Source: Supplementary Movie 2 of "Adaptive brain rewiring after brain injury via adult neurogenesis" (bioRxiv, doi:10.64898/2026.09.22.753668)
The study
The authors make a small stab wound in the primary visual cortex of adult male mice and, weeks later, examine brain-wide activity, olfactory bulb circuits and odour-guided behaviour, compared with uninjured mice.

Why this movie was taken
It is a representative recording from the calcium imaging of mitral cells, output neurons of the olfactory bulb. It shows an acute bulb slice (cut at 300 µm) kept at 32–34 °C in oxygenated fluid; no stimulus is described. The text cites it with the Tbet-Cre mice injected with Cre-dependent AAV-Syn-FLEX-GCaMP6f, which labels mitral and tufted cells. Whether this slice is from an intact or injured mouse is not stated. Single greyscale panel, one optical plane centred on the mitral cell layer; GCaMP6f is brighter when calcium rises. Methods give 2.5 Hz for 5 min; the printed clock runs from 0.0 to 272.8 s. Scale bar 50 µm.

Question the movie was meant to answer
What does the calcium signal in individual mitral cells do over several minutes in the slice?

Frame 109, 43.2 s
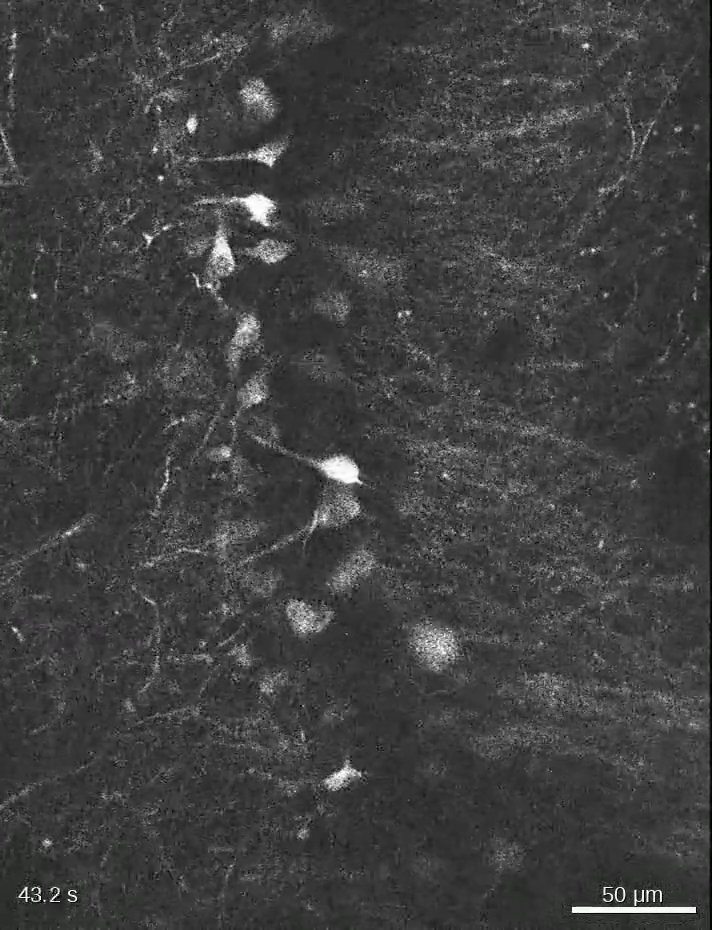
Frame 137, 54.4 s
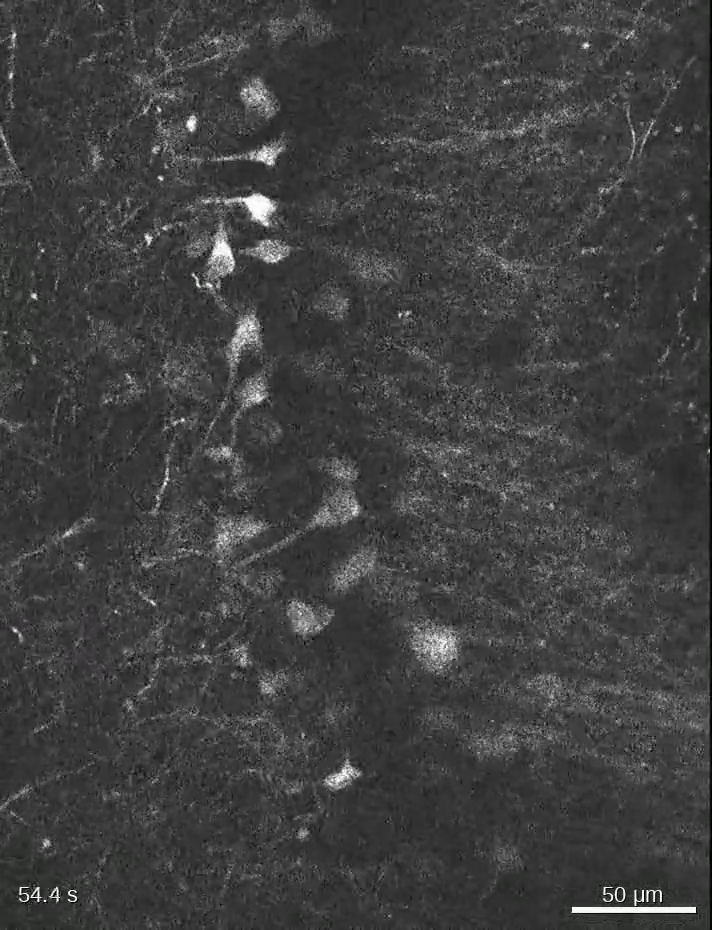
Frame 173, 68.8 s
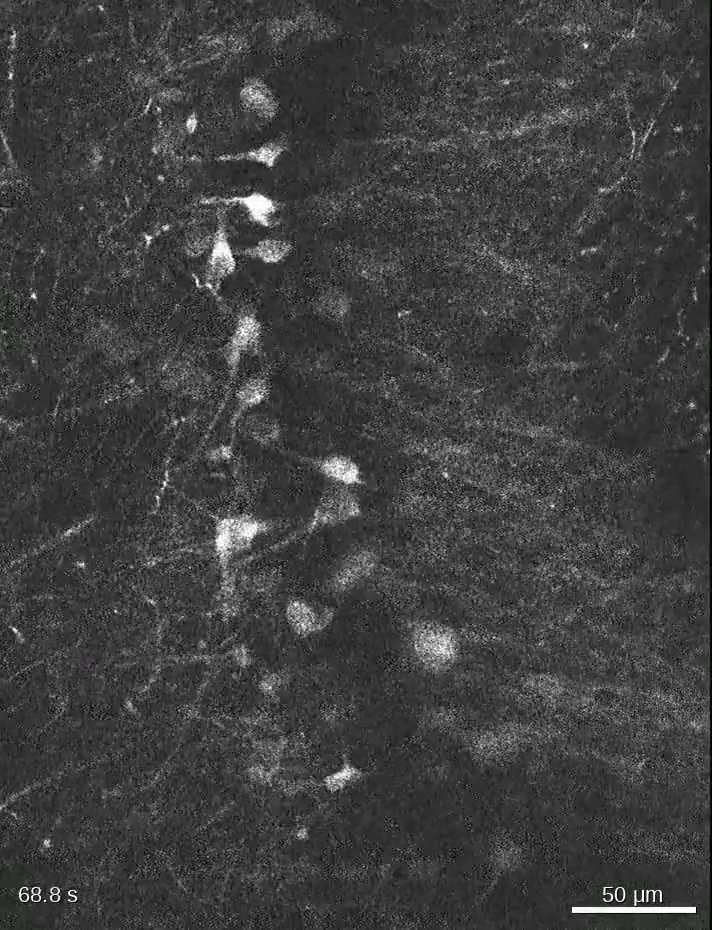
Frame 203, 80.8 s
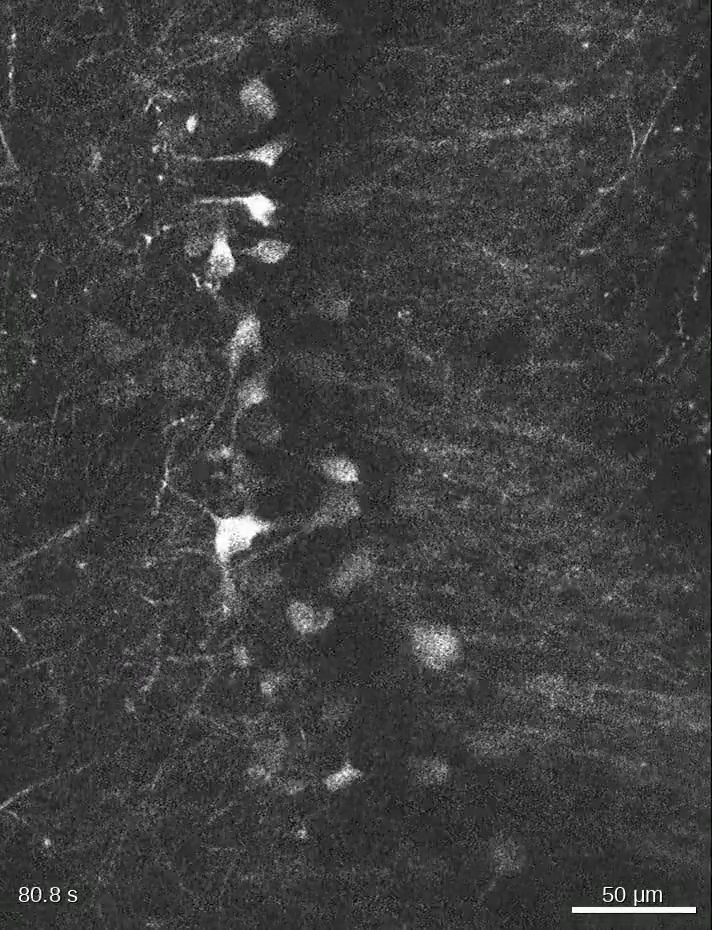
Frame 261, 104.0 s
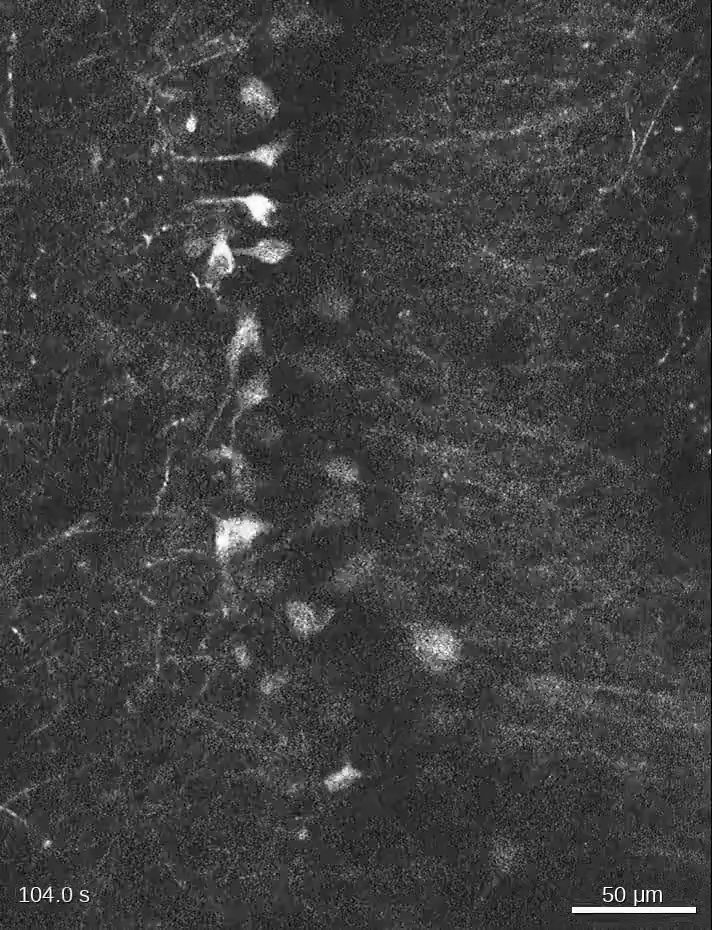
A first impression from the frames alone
A mitral cell holds one flat calcium plateau of about 150 s with an on-step and an off-step of only seconds. Seen: the soma is faint until about 41 s, nearly full by 43 s, flat to about 190 s, half by 192 s, at rest by about 197 s and faint to the end. Its neighbour shows no step. Established: mitral cells can have bistable membranes, and GCaMP6f alone does not hold a signal for minutes. Inference: the cell switched into a persistent firing or depolarized state and back without a described stimulus. This is much longer than the other cells' bouts, and a flat top argues against slow focus drift. One cycle in one cell cannot separate intrinsic bistability from maintained synaptic drive.

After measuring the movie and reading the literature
One bulb neuron stays switched on 2.5 minutes
In an unstimulated slice of mouse olfactory bulb, one of 31 measured cells rose to a steady high calcium level within about three seconds, held it for about 150 seconds, and fell back within about five; it is the longest clean example of a "prolonged" class the authors already plot, and its length resembles firing bursts known from mitral cells in living rats.

What drives this event cannot be tested from the movie: there is no voltage, no blocker and no reference dye. What can be said is what the calcium did. One cell in the mitral row of an unstimulated bulb slice is dim for 41 s, brightens about fourfold in display units within about 3 s, stays bright for 150 s, dims within about 5 s and stays dim to the end. It is one of 31 regions measured, and it completes one cycle.

The steps are real: more than ten times any step in quiet parts of its trace, present in the soma and its process, and without an image jump. The cell just below shows at most a small dip at onset and nothing at offset. One nearby cell drops briefly during the off-step, but such changes are ordinary for it.

"Flat" needs a qualifier. The top is level from 60 to 130 s, then loses 15% per minute while the neighbour loses 16%. The cell's outline changes and the process signal shrinks, so bleaching or slow focus change probably shapes the late part.

The cell is the cleanest of a spread. Several others hold elevations of 30-60 s, one shows repeated slow waves, and three have small, slow or cut-off elevations over 100 s, some possibly drift.

The source paper names the spread: 42-47% of responsive cells have "prolonged" transients, and its example has two plateaus of about a minute. Its slice spike rasters include units that start or stop firing for tens of seconds, layer not given. That makes sustained firing plausible, but no unit is tied to this cell. I found no analysis of duration.

The nearest known result is from living rats: mitral cells burst for 154 s on average, independently of adjacent ones (PMC4254087). That paper says such bursts had not been seen in vitro and proposes membrane bistability. Another states that main-bulb mitral cells, unlike accessory ones, lack sustained responses to strong stimuli (PMC4294165). What remains new is one spontaneous plateau of that length in a slice.

Seen: a two-level calcium signal in one cell. Inferred: sustained firing or depolarization. Untested: bistability, synaptic drive and any link to injury, since the slice's group is not stated. The cheapest next step is to measure plateau durations and edge times in the authors' existing recordings; the decisive one is to record voltage with synaptic receptors blocked and try to toggle the cell with brief currents.

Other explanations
1) Maintained synaptic or network drive as cause of the sustained state (overlaps the best explanation): about 0.3-0.4, not excludable. For: the nearby bursting cell is high at both transitions, and the cell at (340,505) drops during the off-step. Against: the burster is high in 25% of frames, plateau residuals do not correlate with it (r -0.06), and the 340,505 drop is ordinary for that cell.
2) Depolarization block, or a calcium-store or exchanger plateau without spikes: about 0.15. For: GCaMP cannot tell. Against: clean fast return to a low baseline.
3) Deteriorating cell: about 0.07. Against: returns to rest and stays there about 75 s.
4) Focus, motion or display artefact: below 0.02 for the steps. For the late sag it is likely (with bleaching), since the outline changes and the neighbour sags too.
5) Indicator or display compression helping to flatten the top: about 0.3 as a contributor; linearity is unknown. Against: few clipped pixels, and another soma reaches higher levels.

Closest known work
NEAREST: PMC4254087 (opened, passages): main-bulb mitral cells in anaesthetized rats, repeated bursts typically >100 s (154 +/- 7.2 s in male rats), asynchronous in adjacent pairs; says long bursts had not been observed in vitro (as of 2014) and suggests bistability. Same: cell class, duration, independence. Left as new: one spontaneous calcium plateau of that length in a mouse slice.
Heyward 2001 (PMC6762867; tried, not open): known here only through PMC4254087: spontaneous up and down states in vitro, switchable by brief pulses.
PMC4684409 (opened): accessory bulb, minutes of firing after brief stimulation; evoked, other bulb.
PMC4294165 (opened): accessory but not main-bulb mitral cells show sustained firing to strong stimuli.
PMC7244196 (opened): accessory-bulb slices, Tbet-Cre GCaMP6f, infra-slow bursts of about 6-9 s; other bulb, shorter.
PMC11275187 (opened): main-bulb slices, regular firing (about 60%), bursts of about 2 s, about 5% switch pattern.
PMC8982644 (opened): rat slices, bursts and silent periods.

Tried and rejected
Focus jump or motion as cause of the steps: rejected. A true late decline: not supported, as the neighbour sags equally. Coupling to the bursting cell: no support (r -0.06). Shared off-step with (340,505): one near-coincidence, ordinary for that cell. Dendrite-first onset: not resolvable at 0.8 s. "Much longer than the other cells' bouts": narrowed to fast-edged plateaus, since slower or cut-off elevations over 100 s exist in three other regions. My earlier statement that no neighbouring soma steps along was too broad and is replaced by these counts. The first-pass 20-80% edge times are inflated by the sag; fits in a check are used.

